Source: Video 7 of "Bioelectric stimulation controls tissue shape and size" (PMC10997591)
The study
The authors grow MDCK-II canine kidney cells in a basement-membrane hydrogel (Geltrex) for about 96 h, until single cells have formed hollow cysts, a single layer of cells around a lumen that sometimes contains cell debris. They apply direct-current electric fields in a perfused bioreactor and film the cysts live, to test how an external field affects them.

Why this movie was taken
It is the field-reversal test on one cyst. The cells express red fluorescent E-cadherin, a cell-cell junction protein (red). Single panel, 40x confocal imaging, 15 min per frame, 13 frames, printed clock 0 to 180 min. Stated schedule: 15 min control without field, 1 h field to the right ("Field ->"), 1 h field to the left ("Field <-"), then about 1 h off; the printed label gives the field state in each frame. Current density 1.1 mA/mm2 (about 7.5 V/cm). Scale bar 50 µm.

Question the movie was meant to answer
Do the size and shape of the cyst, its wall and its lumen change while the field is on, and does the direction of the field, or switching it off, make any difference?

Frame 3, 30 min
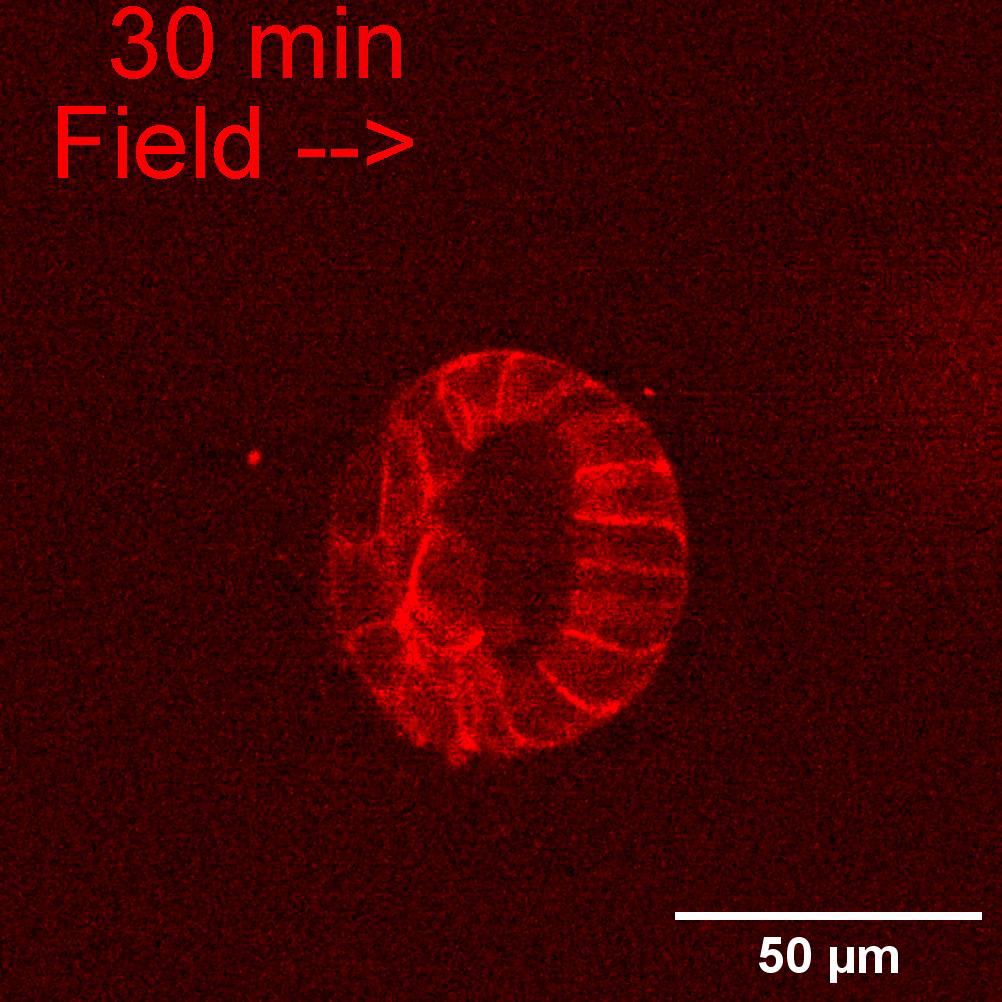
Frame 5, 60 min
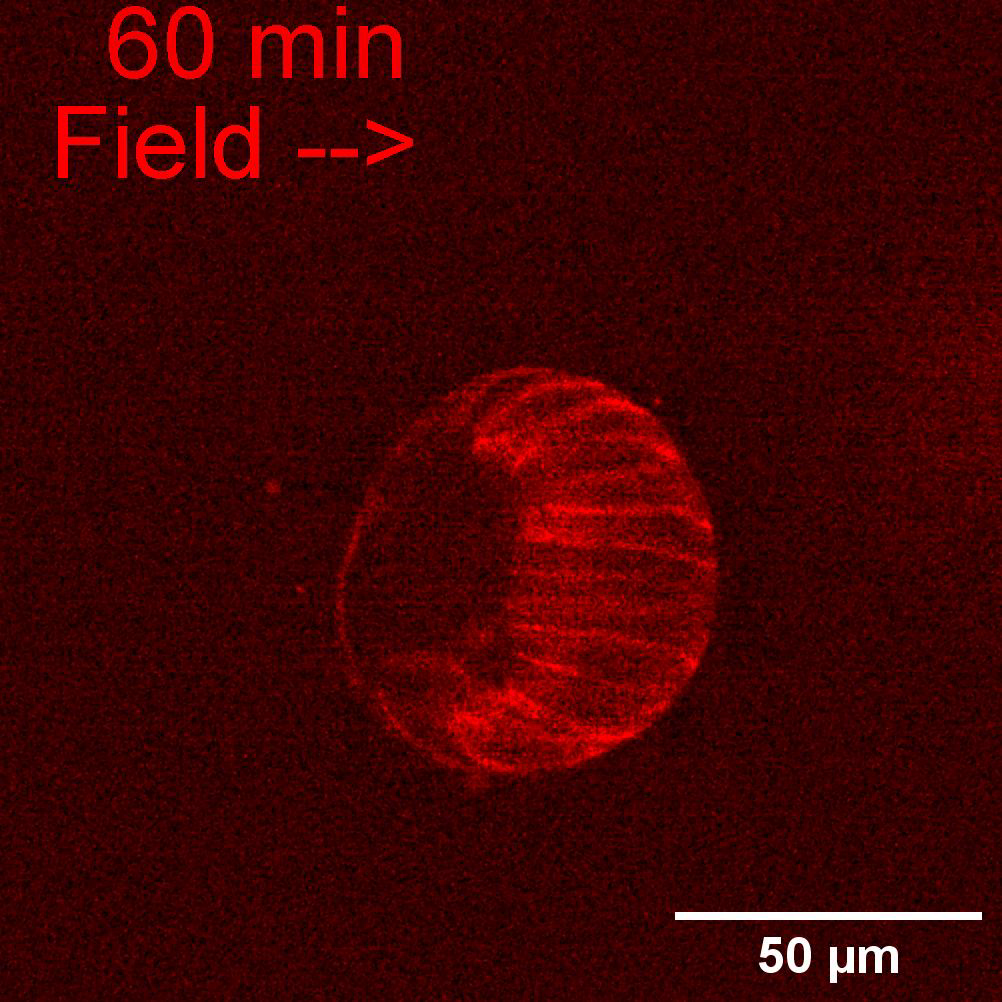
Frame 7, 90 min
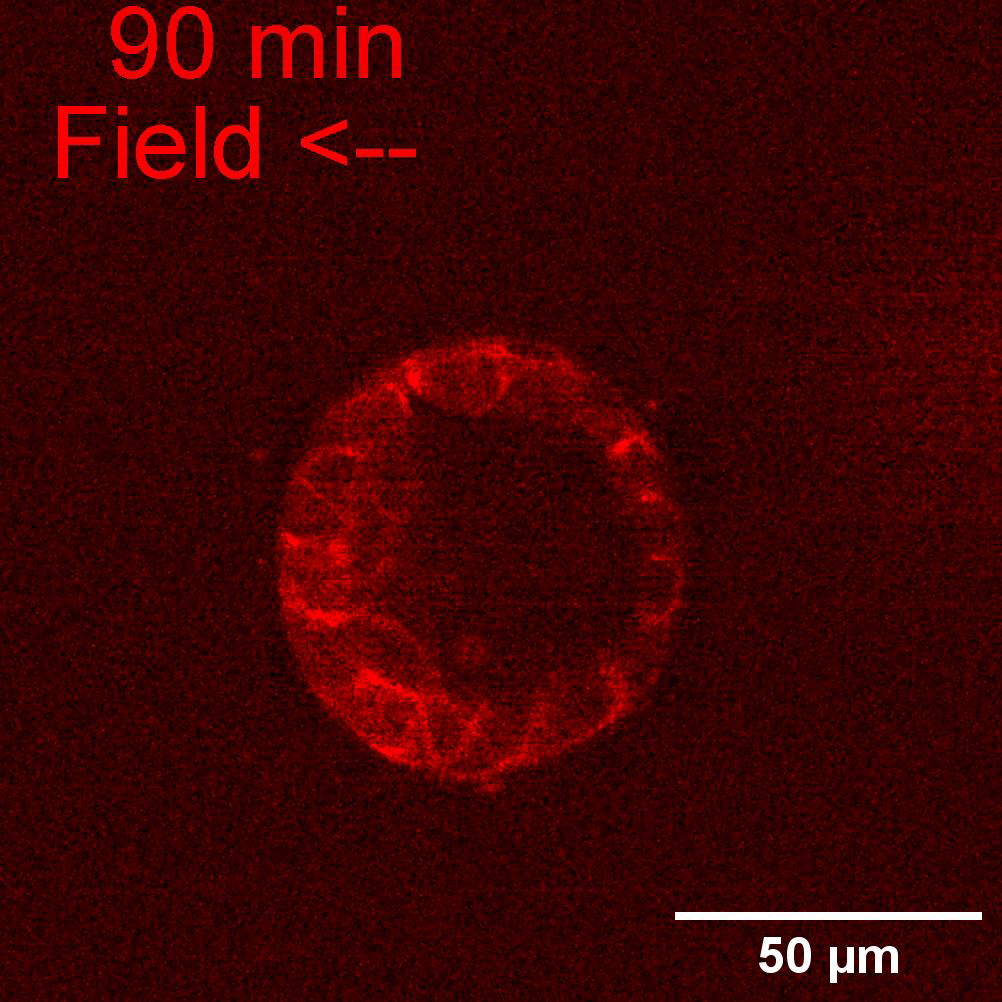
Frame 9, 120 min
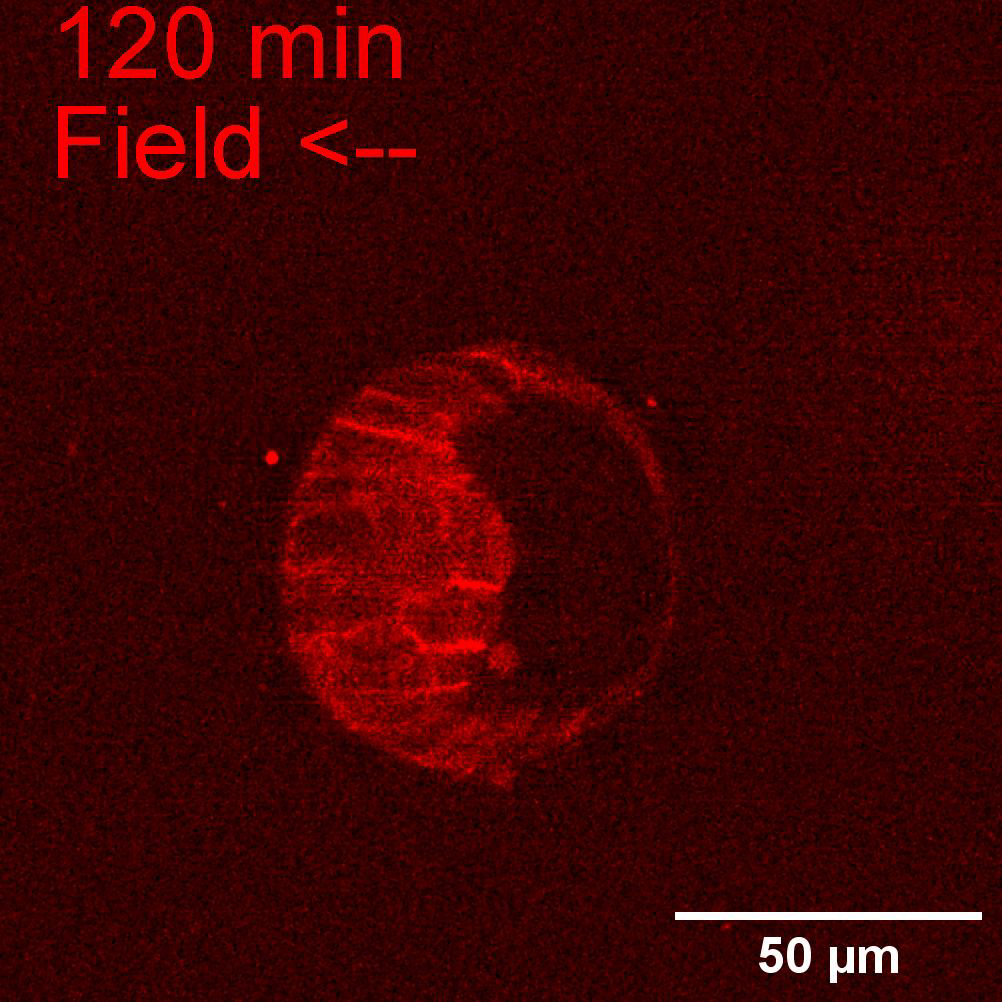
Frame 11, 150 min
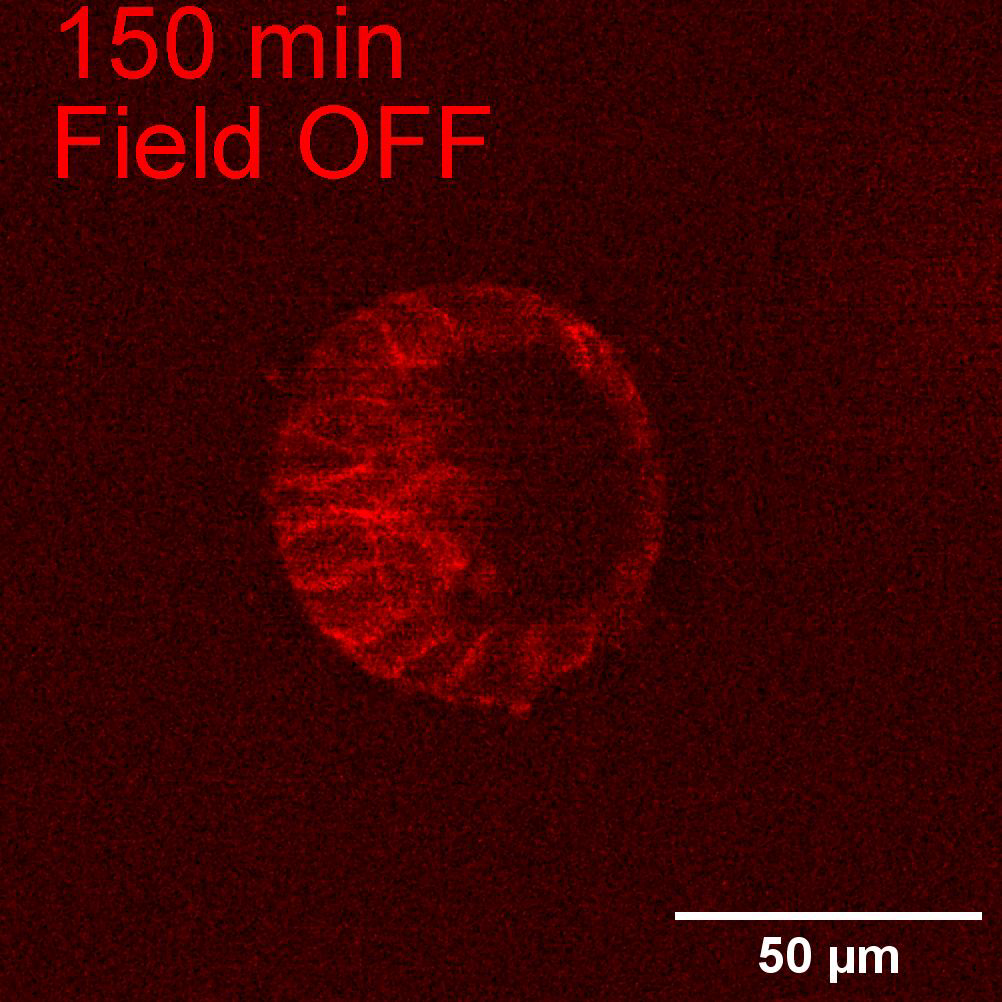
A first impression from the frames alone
The whole cyst may shift a few micrometres through the gel with the arrow, reverse with it, and partly recoil after switch-off. Seen in frames: my notes called the displacement drift, but judged against the midpoint of the two specks (contact-sheet estimate, about 1-2 µm error) the outline is not stationary. Its centre sits about 7 µm to the first-arrow side of the midpoint at 0-15 min, about 10-11 µm at 45-60 min, about 3-4 µm at 90-105 min, about 1 µm at 135 min, and back to about 4 µm at 180 min. The gap between one speck and the nearer wall closes from about 10-12 µm to 1-2 µm after reversal. Inference: alongside internal reshaping, the epithelium may crawl as a unit or be displaced elastically in its gel. The slow partial return fits stored elastic strain. Unequal inflation of the two sides, or specks lying at another depth, could mimic part of it.

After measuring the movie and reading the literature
One cyst shifts toward the cathode in gel
In the paper's only field-reversal movie opened (one cyst), the hollow kidney-cell cyst moved about 4 µm one way and then 8-9 µm the other way relative to two nearby specks in its gel; the cause is untested, and of four other untreated cysts two shifted the same way (one briefly, one with lopsided swelling) and two shifted the opposite way.

What is untested comes first. There is one reversal movie and one cyst, with no far-field beads, no 3D tracking, no fixed cyst and no force measurement. The cause of the motion is therefore inferred.

The paper describes cells of a hollow cyst creeping around the shell toward the cathode and thickening that side. The question here is whether the cyst as a whole also moves in its gel.

In this one cyst it moves relative to its nearest landmarks. The outline centre lies 6.4-6.7 µm right of the midpoint of two gel specks at first, 10.3 µm after an hour of field to the right, and 1.7 µm just after the field to the left. The single field-free interval changes by 0.3 µm. Between 60 and 135 min both walls move left by 8-9 µm at unchanged width, which one-sided swelling cannot do. In the first phase only the right wall advances, so there swelling remains possible. Recovery after switch-off is weak: 2.6 µm against one speck, 0.6 against the other.

The landmarks are not fixed. The specks draw 2-3 µm closer under either field direction and spread again, and a surface bump travels opposite to the cyst. Crawling cells that pull near matrix backwards would do this, but the bump's nature is unknown.

Other movies are split. Of four other untreated cysts, two shift toward the cathode and two toward the anode. Movie 8, which hardly inflates, shifts 2-3 µm to the cathode in both membrane and nuclei, but this fades with the field still on, so fading need not be switch-off recoil. Its gel moves with the cyst at both poles but shows no rearward flow at the sides, against a simple crawling picture. Movie 3 shifts about 12 µm, mostly because one wall swells further. Movies 1 and 2 go to the anode side. One blebbistatin-treated cyst stays centred, as active crawling would predict.

I did not find this in the source paper's text passages, Figs 4 and 5, or its supplement: displacement there is lumen relative to cyst, and the field model fixes the shell in space. The nearest paper I opened reports cathodal bulk shift of solid glioma aggregates in Matrigel.

The relative movement is real in this cyst and follows the field. Traction on a soft gel is the likeliest cause, at about even odds. How much is cyst motion and how much gel strain is open, and the other movies argue against a general rule.

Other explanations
1. Lopsided inflation moving the outline centre. Seen in Movies 1-3, where one wall travels further. It can explain the first phase here (only the right wall advances) but not 60-135 min. About 20% as main cause.
2. Gel strain near the specks, so that the specks move rather than the cyst. The 2-3 µm spacing changes show some of this; the split between cyst motion and gel strain cannot be settled without far-field specks. About 15% as main cause.
3. Passive electrophoretic or electro-osmotic push on cyst or gel. It predicts a lasting shift in all cysts; Movie 8 relaxes with field on, Movies 1-2 go the other way, blebbistatin shows none, and the supplement calls electro-osmotic shear too small to deform the epithelium. About 10%.
4. Stage drift, focus, tilt or segmentation. Stage drift cancels; focus alone does not move a fixed speck laterally; perpendicular offset is flat and the no-field interval gives 0.3 µm. About 5%. Tilt could not be tested from one plane.

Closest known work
PMC6441013 (Lyon 2019; opened, passages read), nearest: solid U87 glioma aggregates in Matrigel, 100-250 V/m; cathodal bias of 37-68 µm after 8 h, and the text says the bulk of the aggregate shifted. Same: a whole multicellular body moves to the cathode in basement-membrane gel. Differs: invasive solid tumour aggregate, no lumen; no reversal or gel markers in the passages read.
PMC10997591 (source; opened, passages read): cathodal electrotaxis around the cyst and reversing wall asymmetry; no motion of the cyst relative to its gel found.
PMC13440421 (SCHEPHERD 2026; opened, passages read): repeats MDCK cyst inflation in a new device; no translation found in those passages.
PMC8070162 (not opened, abstract only): traction forces of breast acini without a field.
Left as new: a few-µm, field-reversing shift of one hollow epithelial cyst relative to gel specks.

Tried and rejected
Measurements that failed or went against the reading:
- Movies 1 and 2 outlines shift anode-ward.
- Movie 8 fades with field on.
- Near-gel maps: no rearward side flow in Movie 8, mixed in Movie 2; several bins have few points or missing steps.
- Recoil is only 0.6 µm against speck B.
- Movie 3: the shift goes mostly with one wall swelling.
- Movie 1 outline is spoiled by debris early, so only its sign is used; its nuclear extents are unreliable. Movie 2 nuclear mid scatters from -2.4 to +6.9 µm and does not confirm the membrane value of -2.0.
- Out-of-focus haze as far reference: rejected, tens of px jumps.
- First outline threshold failed in frame 8; loose blebbistatin outline replaced.
- PI3K-inhibited Movie 12, where the shift should reverse, was not opened (five-movie limit).

